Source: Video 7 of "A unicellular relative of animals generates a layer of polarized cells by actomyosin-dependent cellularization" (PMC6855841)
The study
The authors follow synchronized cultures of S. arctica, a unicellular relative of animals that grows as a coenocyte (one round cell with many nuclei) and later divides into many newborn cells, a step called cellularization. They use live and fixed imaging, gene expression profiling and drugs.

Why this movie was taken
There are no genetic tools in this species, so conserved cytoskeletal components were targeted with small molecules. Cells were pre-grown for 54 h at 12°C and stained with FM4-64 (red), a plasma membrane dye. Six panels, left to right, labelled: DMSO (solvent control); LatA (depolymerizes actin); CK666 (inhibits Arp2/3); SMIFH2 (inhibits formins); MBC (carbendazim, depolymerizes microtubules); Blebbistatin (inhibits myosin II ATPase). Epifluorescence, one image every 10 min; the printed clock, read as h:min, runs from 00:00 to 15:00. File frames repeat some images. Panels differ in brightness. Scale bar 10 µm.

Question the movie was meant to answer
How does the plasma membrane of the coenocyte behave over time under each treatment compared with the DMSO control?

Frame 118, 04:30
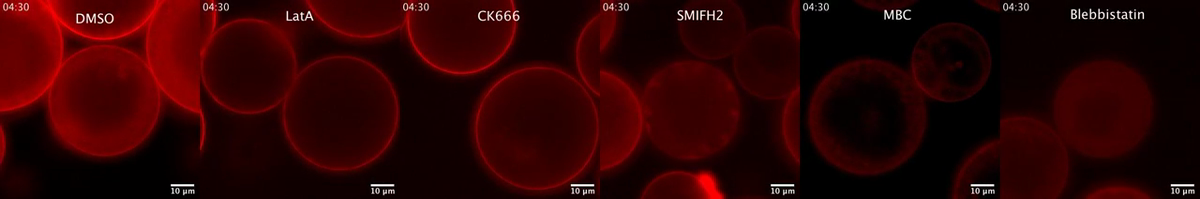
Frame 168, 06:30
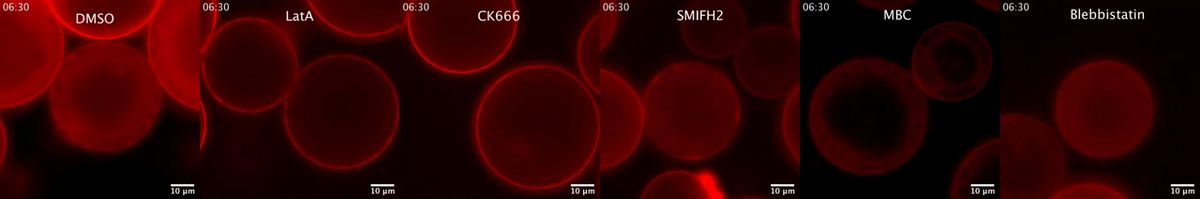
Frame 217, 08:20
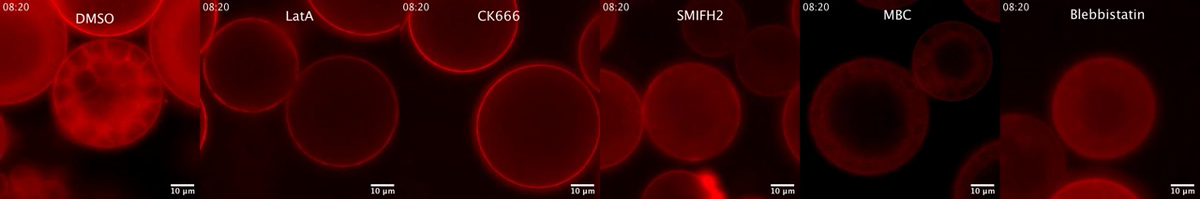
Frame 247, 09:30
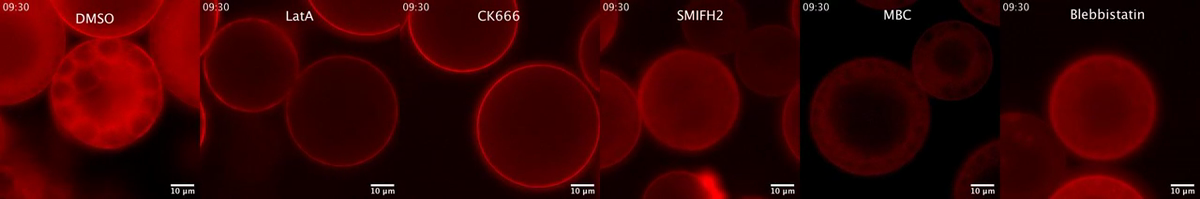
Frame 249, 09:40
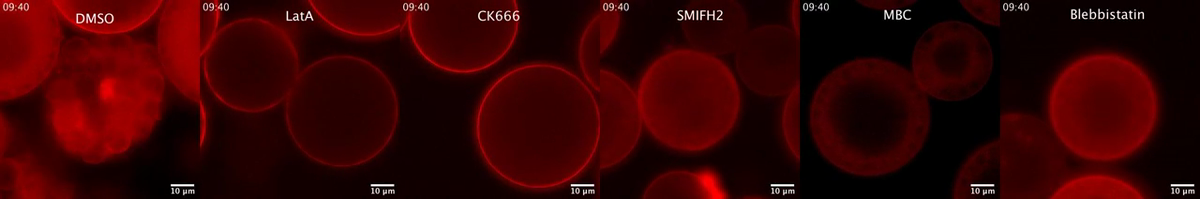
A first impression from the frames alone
A subcortical FM4-64 band thickens for hours, then clears from the compartments as furrows form. Seen: the MBC cell's bright peripheral layer slowly broadens and its dark centre shrinks and blurs until 11:30. By 12:20 the peripheral compartments have dark cores and the signal sits in radial arms and a central hub. The control has a similar hazy band before furrowing and dim-cored compartments afterwards. The blebbistatin cell also shows a broad band around a dim centre but never furrows. Inference: the band may be a store of endomembrane or dyed vesicles built up before cellularization and used quickly to make furrow membrane. Myosin II would then be needed to use the store, not to build it. Alternatives are peripheral cytoplasm thickening around a shrinking central vacuole, or out-of-focus surface signal.

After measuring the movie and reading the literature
Membrane dye creeps inward except when actin blocked
Before these giant cells divide, a membrane dye slowly fills their outer cytoplasm at a steady rate, which looks more like ordinary dye uptake than a membrane store being built, and in the few cells measured under two actin drugs the dye stayed mostly at the rim.

What the finding needs most cannot be tested here: bleaching the band, a dye pulse, or electron microscopy before furrowing. No file shows whether the dye-bright layer is a membrane store.

The thickening is real in both measurable microtubule-inhibited (MBC) cells: interior signal overtakes the rim. In the large one the boundary moves from about 6 to 11 µm deep at nearly constant radius, almost linearly, with no step before furrows. The dark centre mostly fills in above a clipped black floor. The two DMSO cells gain interior signal relative to the rim, but the central one does not widen steadily. Neither blebbistatin cell in this movie shows a growing band; they are hazy from an out-of-focus start.

The clearing is strong in both MBC cells and brief in the DMSO cell. In two untreated cells, Videos 3 and 4, compartments stay near or above the pre-furrow level, so dark cores there are mainly contrast with brighter furrows.

Against a closed store, total signal rises during or after furrowing in the MBC cell and in Videos 3 and 4. Video 4 begins as a thin rim and fills over about five hours. In Video 8, a blebbistatin cell has invaginations first and haze later. Slow loading of dye from the bath, then dye-exposed furrows, is my preferred account. Some measurements cut the other way: in MBC the outer sum falls as the inner rises; the DMSO total is flat early in furrowing; loading steepens somewhat; and Rab5 and Rab11 transcripts rise near 54-60 h, so some transfer from band to furrow remains possible.

The side observation is narrower than I first put it. In 2 of 2 LatA and 2 of 2 CK666 cells the interior stays near half to two thirds of the rim for 11.5 h. It catches up in 2 of 2 MBC, 2 of 2 DMSO, one untreated cell and one Video 8 blebbistatin cell. SMIFH2 is unclear (1 of 3). This fits actin-dependent endocytosis, known in fungi, but also arrest at an earlier stage. Interior signal does rise in absolute terms under both actin drugs, mostly alongside the rim.

The source paper displays the contrast in Figure 6-figure supplement 1A without discussing it. The nearest paper opened, PMC13710129, uses the same dye and MBC, shows brefeldin-sensitive trafficking, and leaves the cortical reservoir question open. What remains new is a small drug contrast in dye entry, cause unknown. The store idea is untested and not supported by this movie.

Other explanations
A. Membrane store drawn into furrows, with myosin II needed to use it (about 15%). For: MBC outer -120 while inner +228 in 40 min; flat DMSO total early in furrowing; Rab11/Rab5 transcripts rise; high brefeldin A blocks furrowing. Against: 0 of 2 untreated cells in Videos 3 and 4 clear; invaginations before haze in Video 8; totals later climb. The myosin part has no independent test: it restates that blebbistatin blocks furrows while dye still enters (Video 8, 1 cell).
B. Cytoplasm thickening around a shrinking central region (about 15% as main cause; may add to loading). For: inward boundary at constant radius in MBC; bright-field dark front in Fig 1C. Against: Video 4 centre and mid rise together (centre/mid 0.84 to about 0.88).
C. Focus, scattered light, display floor (about 5% as whole cause, but it contributes). For: widefield; MBC centre clipped; SMIFH2 and blebbistatin defocused early. Against: LatA and CK666 cells keep a bright rim under the same kind of imaging.
D. For the actin-drug contrast: arrest at an earlier stage instead of blocked uptake. Fig 6B,C: LatA cells lack actin, most CK666 cells stay at the patch stage, SMIFH2 and blebbistatin cells go further. As likely as blocked uptake and untested.

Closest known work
PMC13710129 (opened, key passages): nearest. S. arctica, FM4-64, DMSO and MBC at 10-min intervals; nuclei are dye-excluded areas, so cytoplasm takes dye; furrow kinetics, TEM tomography, FIB-SEM, brefeldin A; says it is unclear whether a cortical membrane reservoir exists. Dye added 30 min before imaging. Left as new: the hours-long dye time course and its contrast under LatA and CK666.
PMC6855841 (opened; source): the same movie; displays but does not analyse the haze.
PMC7889276 (opened, passages): review of FM4-64 as an endocytosis marker in yeast and filamentous fungi. Same dye behaviour, other organisms.
PMC12422587 (opened, passages): Arp2/3 branched actin powers endocytic internalization in Aspergillus; latrunculin used to depolymerize actin. Same proposed mechanism; the passages I read do not show a bulk dye uptake test like this one.
PMC10944109, PMC1698916 (not opened, abstracts only): Arp2/3 in yeast endocytosis; Golgi-derived vesicles in Drosophila cellularization.

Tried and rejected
Rejected as causes: repeated frames (deduplicated); a single-threshold effect (four thresholds agree in direction); cell growth (radius flat from 5 h); a loading step just before furrows (none). Saturation is negligible in MBC.
Corrected: my first version grouped SMIFH2 and Video 7 blebbistatin with cells in which dye enters; their ratios were high from the out-of-focus start, so they do not show entry by this measure (0 of 2 blebbistatin, 1 of 3 SMIFH2). I also lowered the loading and novel-case probabilities.
Limits: circle fits slipped for blebbistatin and SMIFH2 and were redone; the DMSO fit fails after release. LatA3 and MBC3 could not be measured. Edge sectors of neighbours may include adjacent-cell light, and left DMSO and second blebbistatin cells give noisy ratios. MBC black clipping lowers early ratios there.

